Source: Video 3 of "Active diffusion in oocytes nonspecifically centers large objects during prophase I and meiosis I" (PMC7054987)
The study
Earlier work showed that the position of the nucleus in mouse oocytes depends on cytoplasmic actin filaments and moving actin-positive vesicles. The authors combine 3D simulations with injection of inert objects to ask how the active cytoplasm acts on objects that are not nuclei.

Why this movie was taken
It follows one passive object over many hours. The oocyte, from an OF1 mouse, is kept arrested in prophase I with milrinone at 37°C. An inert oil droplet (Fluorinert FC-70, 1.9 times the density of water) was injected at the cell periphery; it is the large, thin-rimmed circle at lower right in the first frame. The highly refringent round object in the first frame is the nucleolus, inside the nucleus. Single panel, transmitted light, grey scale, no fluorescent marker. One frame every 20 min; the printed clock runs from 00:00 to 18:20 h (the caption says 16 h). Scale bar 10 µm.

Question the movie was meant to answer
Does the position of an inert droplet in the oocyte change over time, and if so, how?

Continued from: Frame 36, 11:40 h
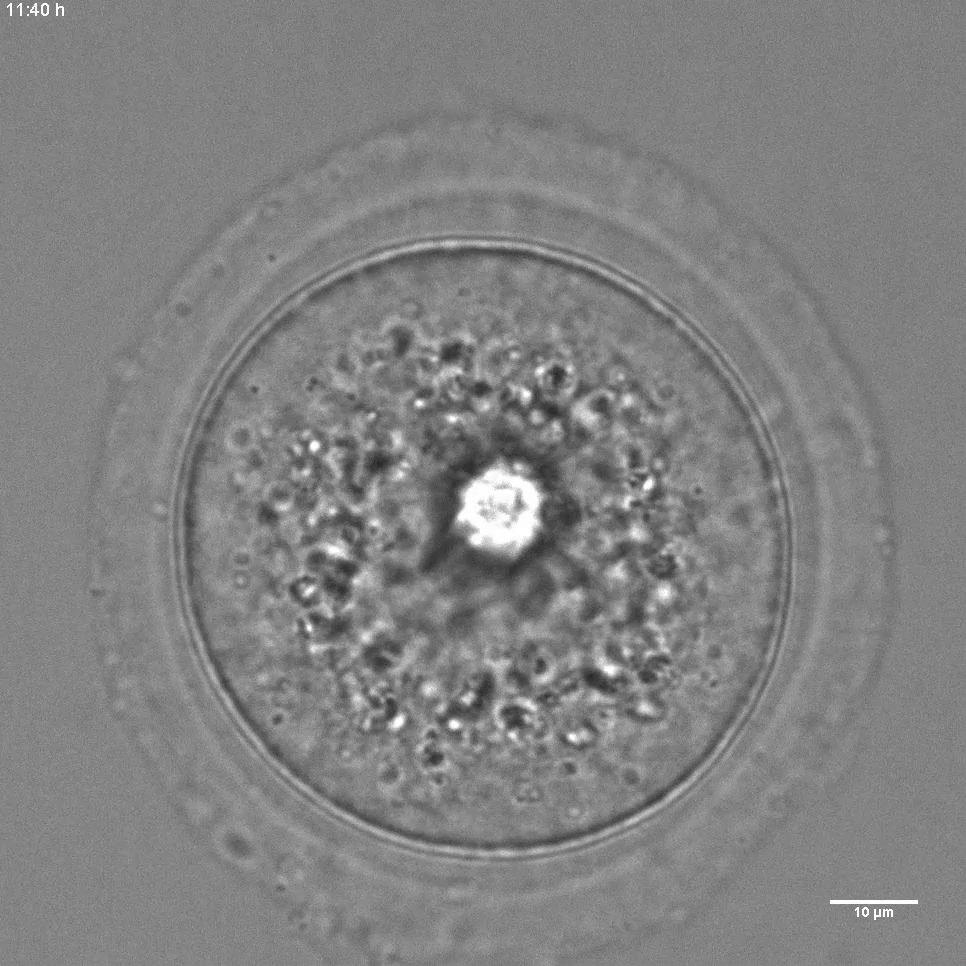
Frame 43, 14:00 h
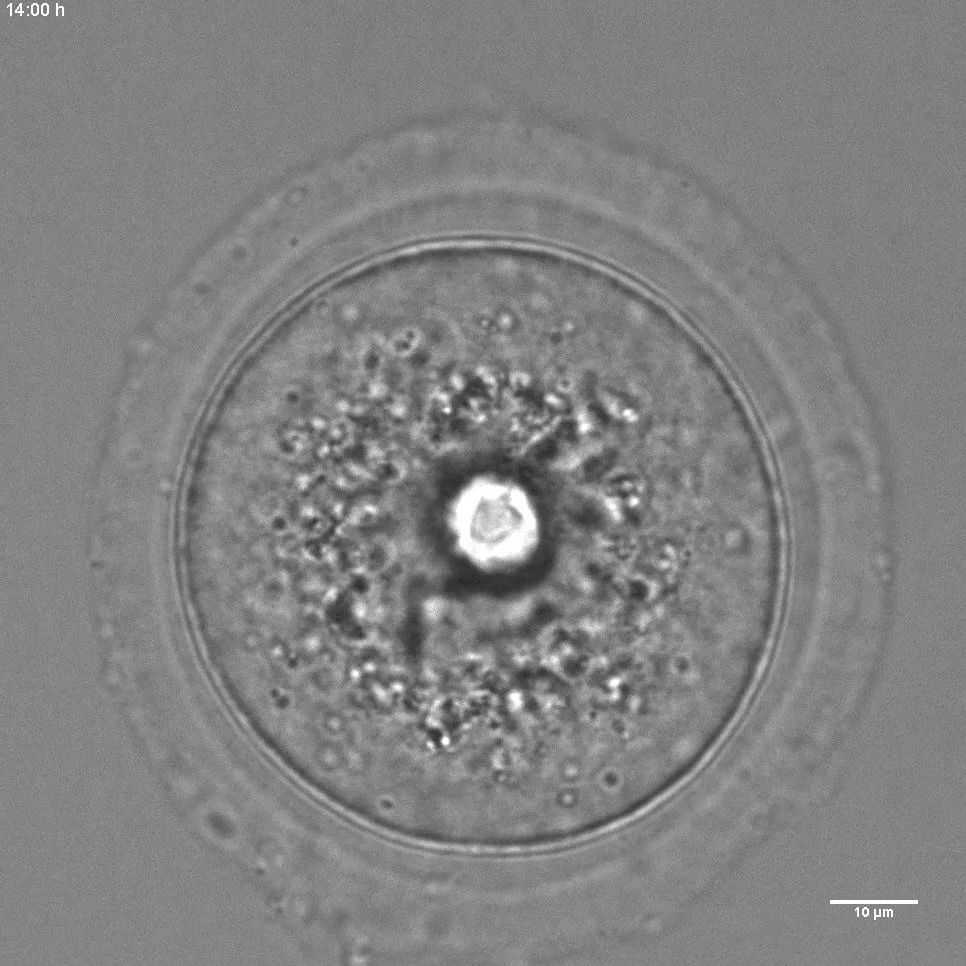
The droplet is now held near the cell centre more steadily than at any time so far, and the stirring around it is beginning to fade. Measured against the cell outline, it stays about 4.5–5 µm from the centre until 12:20 h, eases in to about 4 µm by 12:40 h, and ends at about 3 µm; its steps are under 1 µm and, from 13:00 h, no more than about 0.4 µm. The 11:40 h change was therefore not the start of an escape.

Until about noon on the clock the granule pattern was completely new in every frame. From about 13:00 h a little of it survives 20 min, and between 13:40 and 14:00 h clearly more does. Granules still rearrange, so the cytoplasm has not halted, but weakening pushes may explain part of the droplet's quiet. Weak, balanced pushes near the centre or confinement by the nucleus could add to it; a dense droplet resting at the bottom pole would also look this still.

The droplet's core smooths, suggesting some movement in depth or fewer granules in the light path. By 14:00 h granules ring a smoother zone about 25 µm wide that holds the droplet and is probably the nuclear region. Dark bands beside the droplet could be shadow or an edge of that region. The nucleolus remains untraceable, presumably masked, so prophase arrest is likely but unconfirmed.

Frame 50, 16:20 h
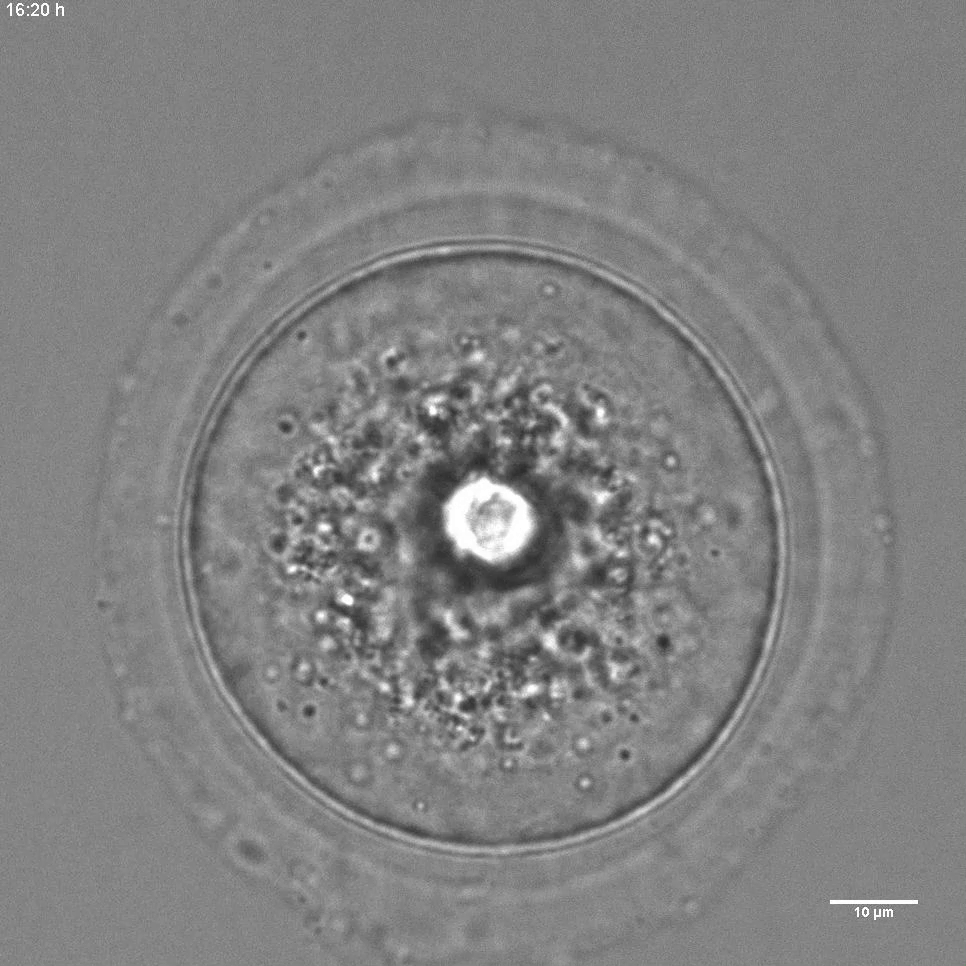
The cytoplasm loses most of its stirring in this interval, and the droplet stays where it was. Up to 14:40 h the granules are still partly reshuffled within 20 min, but from 15:00 h onward most of them can be followed from frame to frame, including a bright granule, a ring-like vesicle and a curved cluster. Those that move shift only a micrometre or so, and at 16:00 h they shift largely together rather than past one another. This continues the slowing that began near 13:00 h. Declining actin-vesicle activity, ATP loss or gelling after long culture could cause it, though actin is unseen.

The droplet lies about 3 µm from the cell centre in projection throughout, with steps below 0.5 µm, close to measurement error. It was already this steady at 13:00 h, before most of the granules locked, so nearly still granules alone do not explain its quiet, although weakening stirring may. Balanced central pushes, confinement by the nucleus or rest at the bottom pole remain possible.

The dark band beside the droplet persists for about two hours while fading, so it may be a slow-moving structure rather than shadow. The nucleolus remains hidden, so prophase arrest is presumed, not confirmed.

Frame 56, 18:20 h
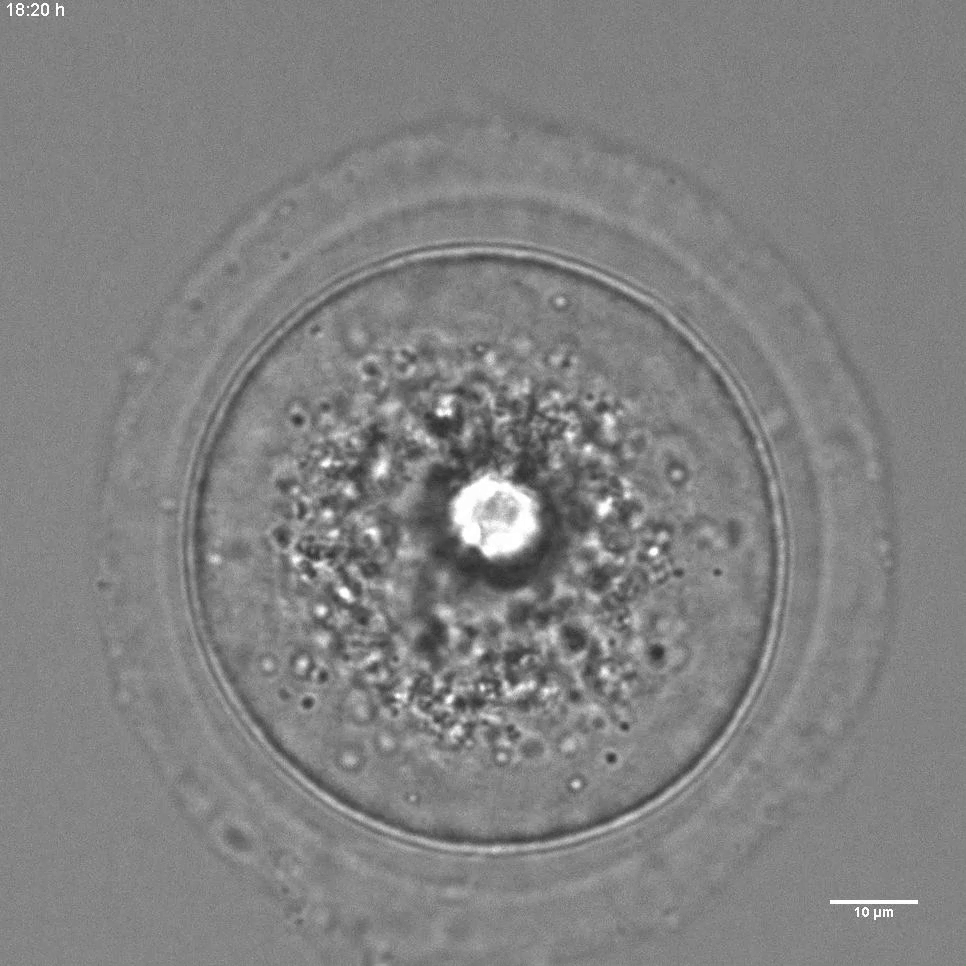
The cytoplasm is now almost locked in place, and the droplet with it. Many granules keep their neighbours for the whole 2 h: a bright granule and several dark bodies in the outer cytoplasm shift only about 1–2 µm, whereas early on none could be traced across 20 min. The droplet stays about 3–4 µm from the cell centre in projection, creeping under 1 µm. This strengthens the 16:20 h suggestion that stirring has faded, probably through loss of actin-vesicle activity, ATP decline or gelling after long culture or imaging; nothing here separates these.

The final stillness is therefore weak evidence for balanced pushes. The stronger evidence is the earlier journey, from about 29 µm to 2–3 µm by 10:20 h, made while the cytoplasm was still remixing. An inert object can thus end near the centre in projection, consistent with non-specific cytoplasmic forces, but depth, and so rest at the bottom pole, is unresolved. The nucleolus remains hidden, so prophase arrest is unconfirmed.

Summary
The oocyte's cytoplasm is thought, from earlier work, to be stirred by formin-2-nucleated actin and myosin-Vb-driven vesicles, more strongly near the cortex, pushing large objects inward. None of this machinery is labelled here. The inert droplet began against the cortex, about 29 µm from the cell centre. It left by 00:40 h and had halved that distance by 03:40 h, along an irregular path with a sideways run and pauses, while moving steadily out of focus in one direction. After a jump of more than 5 µm and a partial retreat it came within about 5 µm at 05:40 h, and until about 09:00 h it wandered roughly 3–9 µm from the centre, overlapping the nucleolus in projection. From 10:20 h it stayed about 2–5 µm away. In several intervals (01:00, 01:20, 04:20, 09:00, 11:40 h) the oocyte moved while the droplet hardly did, so those steps are not clear pushes. Granule remixing was complete in every 20 min until about 12:20 h, weakened from about 13:00 h, and was mostly gone from 15:00 h. The nucleolus, last unmistakable at 08:20 h, showed that prophase arrest held until then; later masking by the droplet is the likeliest reason it disappeared.

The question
Yes, the droplet's position changes: it leaves the cortex and travels to the central region, then stays there. The movie answers this clearly in projection (00:00, 03:40, 06:20 and 10:40 h), but only partly in 3D. The sideways run (02:00 h), the 5 µm jumps (04:40, 05:40 h) and the outward moves (05:00, 08:00 h) are the droplet's own and fit fluctuating pushes with an inward bias better than simple sinking. The droplet needs no nuclear envelope or dedicated linkers, which supports non-specific transport. However, one-way defocus from 01:20 to 04:40 h, and a droplet that stays put when the oocyte shifts, suggest it also settled low in the cell. Nothing here tests actin. Two companion movies of the same paper, in oocytes undergoing meiosis I, do so in part: a similar droplet went from about 16 to 4 µm from the centre in about 8 h, but with cytochalasin D only from about 18 to 16 µm in 18 h. That argues against gravity alone, though it is one cell each and another stage. The stillness at 18:20 h says little, because stirring had faded.

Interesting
1. Granules withdraw from the cortex. They nearly reach the cell edge at 00:00 h, but a granule-poor rim is evident at 10:40 h and about 9 µm wide at 18:20 h. Organelles may be centred by the same forces, or redistributed by culture stress or changed microtubules. The change is clear, its cause uncertain. Test: label mitochondria, vesicles, actin and microtubules in injected and uninjected oocytes.

2. Cytoplasmic stirring fades from about 13:00 h and nearly stops after 14:40 h. This may reflect lost actin-vesicle activity, ATP decline or gelling. I am confident of the slowing, not of its cause. The droplet was already steady by 13:00 h, before most granules locked. Test: faster imaging of actin and vesicles with an ATP sensor, plus lower light doses and final viability checks.

3. The oocyte shrinks slowly and steadily, from about 70 µm at 01:20 h, after the focus changed, to about 66 µm at 18:20 h, and its gap from the zona becomes more distinct. This could reflect water loss, medium evaporation or declining viability. Confidence is moderate, because focus affects the outline. Test: measure 3D volume with osmolarity controlled.

